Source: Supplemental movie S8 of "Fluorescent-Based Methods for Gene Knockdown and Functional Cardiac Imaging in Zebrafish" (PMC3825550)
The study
The authors inject zebrafish eggs at the 1–4-cell stage with a morpholino (MO) against cardiac troponin T (tnnt2a) or a control MO with no target in the zebrafish genome. A lissamine-labelled control MO is co-injected, and its fluorescence is used to estimate how much MO each living embryo received. They then examine the heart.

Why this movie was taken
It is one of three control movies for the high-dose (10 µM) translation-blocking MO experiment. The embryo, from the poorly pigmented nacre line, received 10 µM control MO and is filmed at 60 h post-fertilization. It is a single bright-field view focused on the pericardial area, on an inverted microscope; no fluorescent marker is shown. The lissamine level of this embryo is not stated in the caption. The paper gives about 20 frames per second for its heart time-lapses, but whether this applies here is uncertain. No clock or scale bar is visible in the frames supplied.

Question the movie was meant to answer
What do the shape and movement of the heart look like in an embryo given this dose of control MO?

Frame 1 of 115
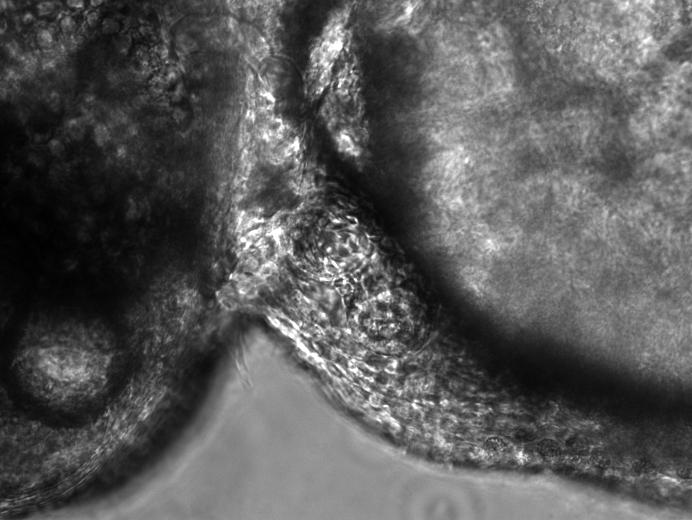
This is the heart of a 60 h zebrafish embryo, lying in the pericardial cavity between the head and the yolk. At this age, the heart is known to be a looped, two-chambered tube of thin myocardium lined by endocardium. Pacemaker cells at the venous pole start each beat. Blood collected over the yolk enters the atrium, crosses the atrioventricular canal into the ventricle, and leaves through the outflow tract toward the head.

Cardiac troponin T (tnnt2a) anchors the troponin complex to thin filaments, allowing calcium to trigger contraction; losing it leaves a silent heart. The control MO should spare this protein, so the movie tests whether 10 µM of MO by itself disturbs heart shape or beating.

Here the heart has formed and sits compactly in its normal place. Two rounded, concentrically outlined profiles lie close together between the yolk and the ventral body wall, probably the two chambers or parts of them cut by the focal plane, though I cannot yet say which is which. The pericardium hugs the heart, with no fluid-swollen space of the kind that often accompanies failing circulation. One frame cannot show beating, so contraction and its phase remain open.

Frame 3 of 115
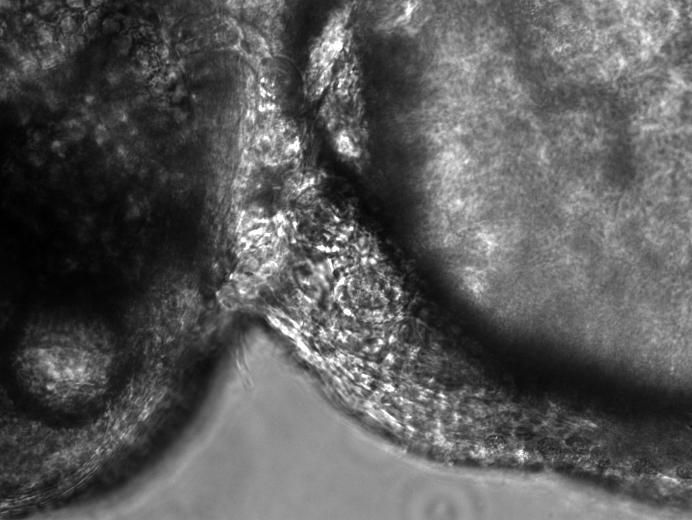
The heart is beating: within two frame steps, its wall and contents rearrange while the yolk edge and ventral body wall stay put, so this is cardiac motion rather than drift of the embryo. The rounded profile farther from the head keeps its ringed outline but is pulled toward its neighbour, mostly in the first step and less in the second. The neighbouring profile loses its concentric outline and becomes a patch of scattered bright grains, perhaps as its wall shortens or rolls out of focus, or as blood cells move through it.

Such rapid displacement fits active myocardial shortening, with calcium acting through troponin on the thin filaments, so enough troponin T is probably present for contraction. Because one chamber can tug the other passively, I cannot yet assign systole or diastole, or decide which profile is atrium. If the rate is about 20 frames per second, this is roughly 0.1 s, only part of a typical beat at this age.

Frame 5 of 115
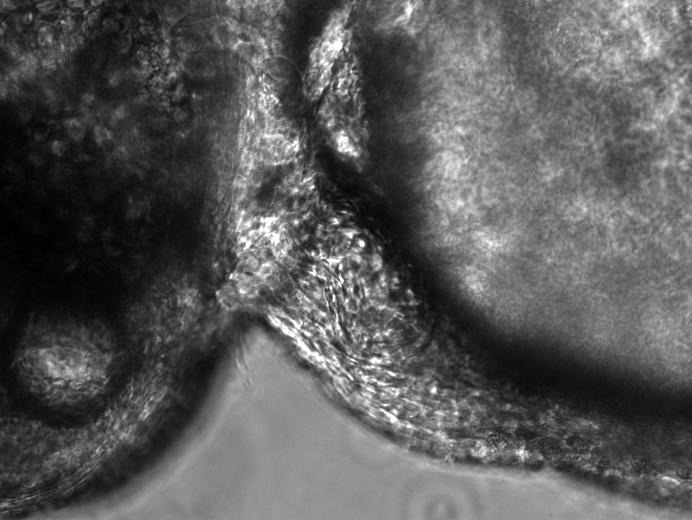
The heart has reversed direction: the part that was pulled headward now extends back along the ventral body wall, probably as a chamber relaxes and refills. The compact ringed profile first loses its outline as the tissue spreads away from the head. It then gives way to a longer sac with a rounded, thin-edged end beside the yolk and fine parallel contours, probably myocardium and endocardium, along its ventral side. Yolk and body wall stay nearly still, so the heart itself is changing shape.

As calcium leaves the thin filaments, troponin-tropomyosin would again block cross-bridges, letting incoming blood stretch the compliant wall. Active pull from the other chamber, or a different part of the loop rolling into focus, could look similar. The small round grains inside may be blood cells, but I cannot follow them.

No boundary is clear between the two profiles in this extended state, so they may be parts of one chamber or two chambers open to each other. The end away from the head lies toward the venous return over the yolk, where an atrium is expected, while a ventricle would lie nearer the outflow at the head; this is only a guess from position. Repeated cycles are needed to judge rhythm.

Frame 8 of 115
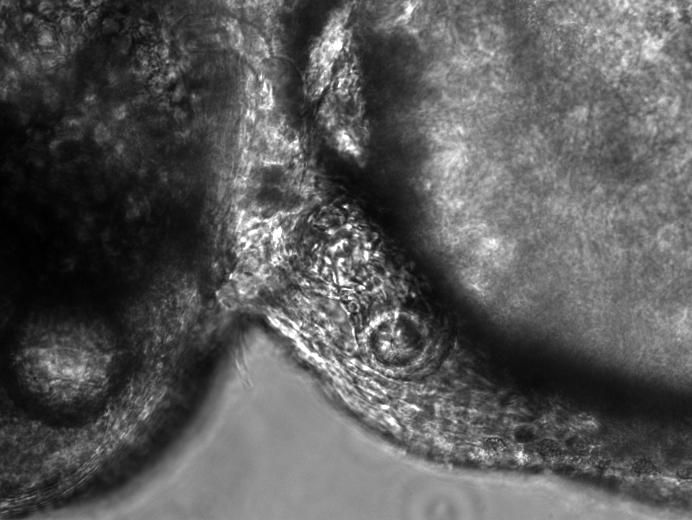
The sac described in the last note fills, then probably contracts, its far end closing down within two frame steps. First it becomes rounder and packed with bright grains, most likely blood cells, behind a thin outer edge. Its end wall then looks thicker, and the grains become concentrated in the headward part. Finally the end closes into a compact ringed profile with a small, radially creased centre. Shortening myocardium would thicken the wall, fold the endocardium inward and push blood toward the head. A part of the loop rotating into focus could also produce rings, and no single blood cell can be followed.

The ringed outline is therefore better read as a contracting state of this chamber than as a separate structure. It is not yet back at the state of the first frame: the ring is crisper and lies about half its own width farther from the head, so it is at an earlier stage of contraction. One beat therefore takes more than seven frames, which would mean fewer than about 170 beats per minute if 20 frames per second applies.

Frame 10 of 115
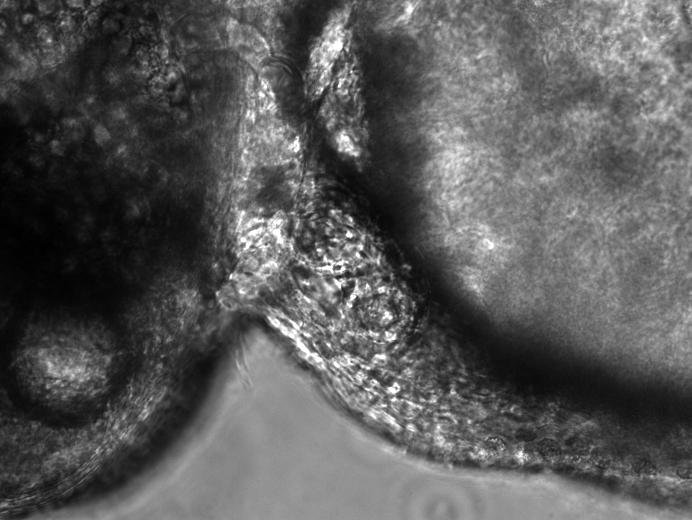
The closed end of the chamber is drawn toward the head as contraction proceeds. Over both steps the ring moves headward by about two-thirds of its own diameter, away from the body wall behind it, and loses its smooth edge and creased centre. Its width hardly changes, so most of this movement is not further closing of the ring. The part between ring and head becomes shorter and starts to round up, so that part is probably shortening too and pulling the closed end with it. A contraction wave running along the tube, or rotation of the loop through focus, could look similar.

The headward part stays full of grains, probably blood cells, as it shortens. Grains also appear along the ventral side behind the ring, where the tissue had looked fibrous, possibly venous blood gathering as this end moves away.

The state of frame 1 is passed again between frames 9 and 10, so one beat takes about 8.5 frames, or roughly 140 beats per minute if 20 frames per second applies. With troponin T spared, such repeated shortening is expected, but little more than one cycle cannot establish a steady rhythm.

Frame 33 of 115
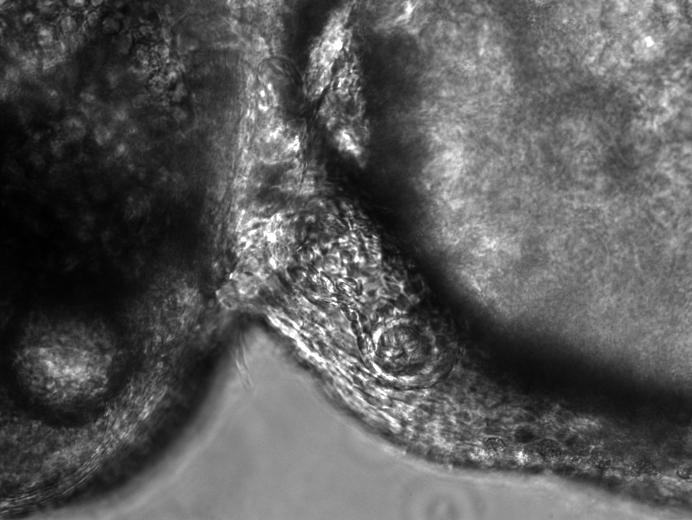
The heart keeps the same beating pattern over nearly three beats. The chamber farther from the head fills, closes into a ring, is drawn headward, then lengthens and refills. Similar states recur about 8.5 frames apart, which at 20 frames per second, if that applies, is about 140 beats per minute.

Filling is brisk: the shortened chamber opens into a smooth-edged sac, and about two frames later elongated grains, probably flattened red cells, pack it. The headward part refills during the same re-extension, before the ring closes, which suggests that both parts relax together and take in blood passively. At frame 33 the far end is closing again while grains crowd the headward part, so contraction probably adds more blood to it from this chamber. That would make the far chamber the atrium and the headward one the ventricle, although looping and focal plane leave this uncertain.

Repeatable contraction and relaxation imply that the contractile machinery switches on and off normally, with no visible pericardial swelling at this MO dose.

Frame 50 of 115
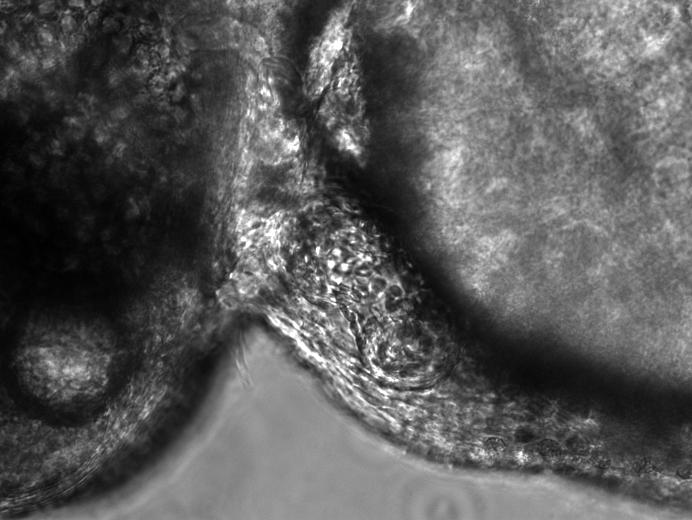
The heart completes two more beats with the same pattern, so contraction is holding steady rather than weakening. The free end of the chamber is again closing at frame 50, at the phase seen at frame 33 seventeen frames earlier. This keeps the period at 8.5 frames, or about 140 beats per minute if 20 frames per second applies.

Within one beat, the free end closes into a ring, then is drawn headward over about five frames, probably as calcium-activated myocardium expels blood. The sac then lengthens and repacks with grains, probably blood cells, within about two frames. Shortening thus takes more than half of the beat and re-extension much less, suggesting a compliant wall and ready venous return.

The headward part also shortens and rounds up as the ring approaches it, then looks paler and less grainy, as if emptied. It may be a second chamber contracting slightly later, which would suit a ventricle fed by an atrium, or both parts may be one ventricle emptying toward its outflow; two beats do not decide between them. The pericardium still shows no swelling.

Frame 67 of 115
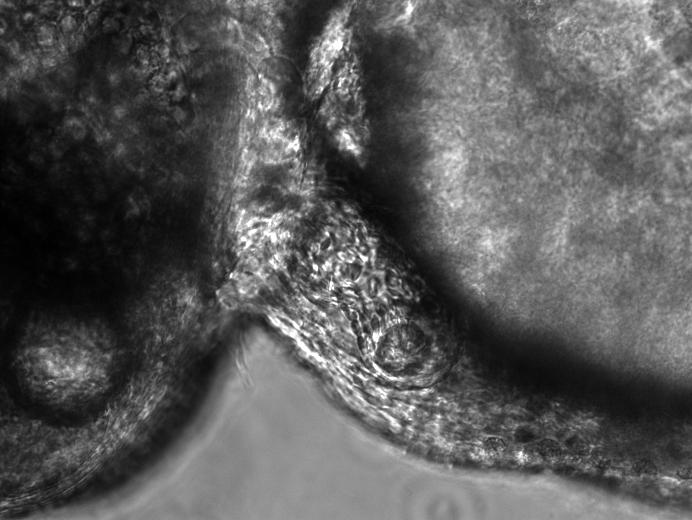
The heart goes through two more beats without visible weakening, dilation or pericardial swelling. The free end is again closing into a ring, within a fraction of a frame of the phase at frame 50, so the period is still about 8.5 frames, or 140 beats per minute if 20 frames per second applies.

The order within a beat is clearer here. The free end closes first and starts to draw headward, and about two frames later the headward part rounds into its own whorled outline. This favours two chambers contracting in sequence, probably atrium then ventricle with a conduction delay at the canal, over a single emptying ventricle, although rotation through focus could mimic it. The true delay may be shorter than two frames, because the headward part begins to shorten almost as soon as the ring moves.

While the free end is short, round grains, probably blood cells, gather along the ventral side behind it. They become less distinct there as the sac re-extends, briefly grain-poor, and repacks within about two frames. That fits venous blood waiting to enter a relaxing chamber, though I cannot trace any cell inside.

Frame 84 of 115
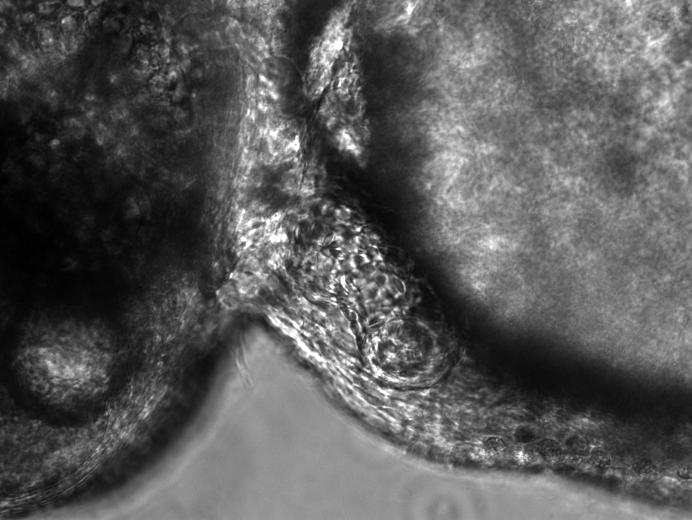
The heart is still beating steadily, with no visible weakening, enlargement or pericardial swelling, so 10 µM of control MO does not visibly impair pumping over this movie so far. Its free end is again closing into a ring, at almost the same phase as at frame 67 two beats earlier. The period therefore remains near 8.5 frames, and the pacemaker is keeping even time within the limits of frame sampling.

The latest beat repeats the sequence. The free end closes, and its ring draws headward while round grains, probably blood cells, fill the headward part. That part then forms its own compact whorl about two frames after the ring closes. The free end next reopens, pale at first, and packs with grains almost at once.

This repeatable delay is consistent with atrium-to-ventricle conduction, but does not prove it: the free end could instead be a ventricle, with its outflow passively distended by ejected blood. An outflow would be expected to swell, though, and the headward part shortens while the ring advances, which fits active contraction better.

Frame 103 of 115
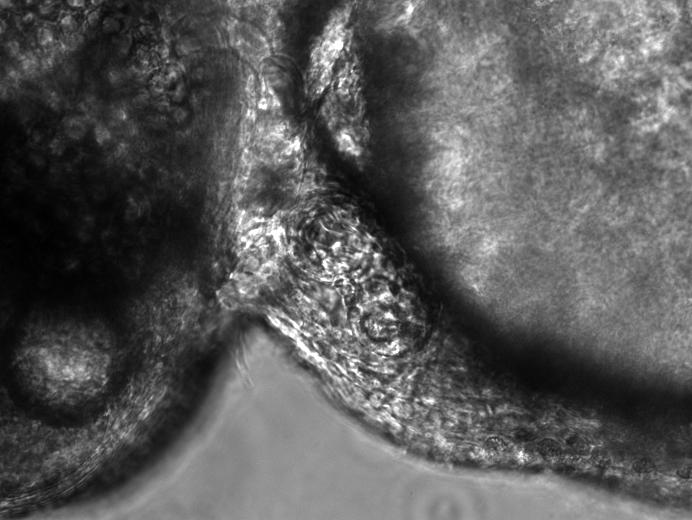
The heart completes about two more beats at an unchanged pace. At frame 103 it is simply further into contraction than at frame 84, a phase it passed again near frame 101, about 17 frames later. The average period thus stays near 8.5 frames, and the filled and contracted outlines look unchanged, with no pericardial swelling.

The headward part's rounding now separates into two steps. As the free end's ring draws headward, the headward part first rounds while packed with grains, probably blood cells, then shrinks to a small, grain-poor whorl one to two frames later. Filling followed by active squeezing favours two chambers in sequence, and the narrow waist between them at frame 103 could be the atrioventricular canal. An outflow tract stretched and then recoiling remains possible, as does movement through focus.

The free end re-extends and repacks within about three frames, so relaxation, like contraction, remains prompt at this control dose.

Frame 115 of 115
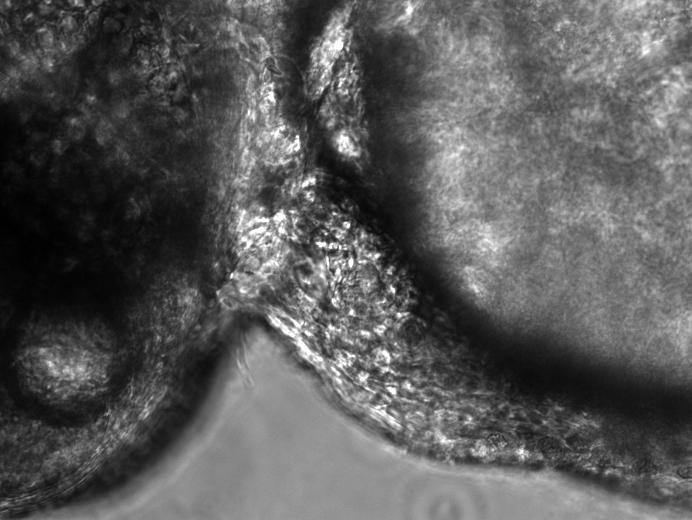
The heart ends the movie still beating in the same order, finishing one contraction and going through nearly all of the next. After frame 103 the free end is drawn headward until about frame 106, then reopens and repacks with grains, probably blood cells, within about two frames. It closes into a ring again over the next two, by frame 110, then draws headward. By frame 115 it is short and unringed, probably at the turn from contraction to relaxation, with round grains gathered along its ventral side as if venous blood were waiting to enter.

The ring stage of frame 103 returns between frames 111 and 112, so the period stays near 8.5 frames. The waist between the two parts also returns, which favours a real constriction such as the atrioventricular canal, although the chambers' identities remain unproven.

Over about 13 beats, the heart shows no arrest, progressive weakening or pericardial swelling, and its beats stay evenly spaced. Its contractile machinery, presumably including troponin T, therefore appears functional at this control dose, though this is one embryo with an unstated lissamine level.

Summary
The heart at 60 h works as a repeating pump in which calcium, acting through troponin on thin filaments, is known to switch myocardial shortening on and off. Here its free end, the part farther from the head, closes into a ring (frames 8, 33, 84) and is then drawn headward over about five frames by roughly its own diameter, with little further narrowing. It then reopens and repacks with grains, probably blood cells, within about two to three. The headward part refills during the same re-extension, stays full as the ring closes, shortens as the ring advances, and becomes a grain-poor whorl about two frames or slightly more after the ring closes. This order suggests atrium then ventricle, although a ventricle ejecting into its outflow, or rotation through focus, could look similar.

Matching phases recur every 8.5 frames (17 frames for two beats), giving roughly 13 beats in 115 frames, evenly spaced to within half a frame. At 20 frames per second, if that applies, this is about 140 beats per minute over nearly 6 s. No arrest, progressive weakening or pericardial swelling appears, and frame 115 catches the heart still cycling, in its shortened state.

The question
The movie answers the question partly: movement clearly, shape less so. The heart is compact, fits closely in its pericardial cavity without visible swelling, and has two parts joined by a narrow waist (clearest at frame 103). It contracts and refills repeatedly, shown by the filling and closing at frames 5 to 8, the headward movement at frame 10, and the returning ring at frames 33, 50, 67 and 84. Chamber identities, looping and ejected volume cannot be settled in one focal plane. The two other 10 µM control movies of the study (S7, S9) also beat regularly, every 9.2 and 10.3 frames, without swelling. The tnnt2a morphant with high lissamine (S12) has a widely swollen pericardium and no detectable beat, as reported for tnnt2a morphants elsewhere (PMC11118826). This embryo therefore shows no gross defect at 10 µM control MO, but its lissamine level is unstated and no uninjected embryo is available for comparison.

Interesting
First, the headward part rounds about two frames after the free end closes. A conduction delay at the atrioventricular canal is known to develop by 36–48 h (PMC2430899) and could explain this; passive filling of an outflow is the alternative, but the headward part shortens and empties as the ring advances. Confidence is moderate for the order and low for the length of the delay and its cause. Faster calcium imaging with chamber-specific reporters would test it.

Second, the closing ring has a gap between its outer and inner outlines, and at frame 8 a radially creased centre. The gap could be cardiac jelly, which is thicker in the future atrium than in the future ventricle at 26 h (PMC8752364), and the creases endocardium folding as the lumen shuts, helping a thin wall close it. Confidence is low, because optical edges can mimic layers. Light-sheet imaging of labelled myocardium and endocardium, with hyaluronidase to remove jelly, would test it.

Third, round grains gather along the ventral side while the free end is short (frames 10, 115), then become less distinct as it re-extends. Venous blood may queue there before rapid filling. Confidence is low to moderate; tracking gata1-labelled red cells at high speed would show whether they enter the chamber.

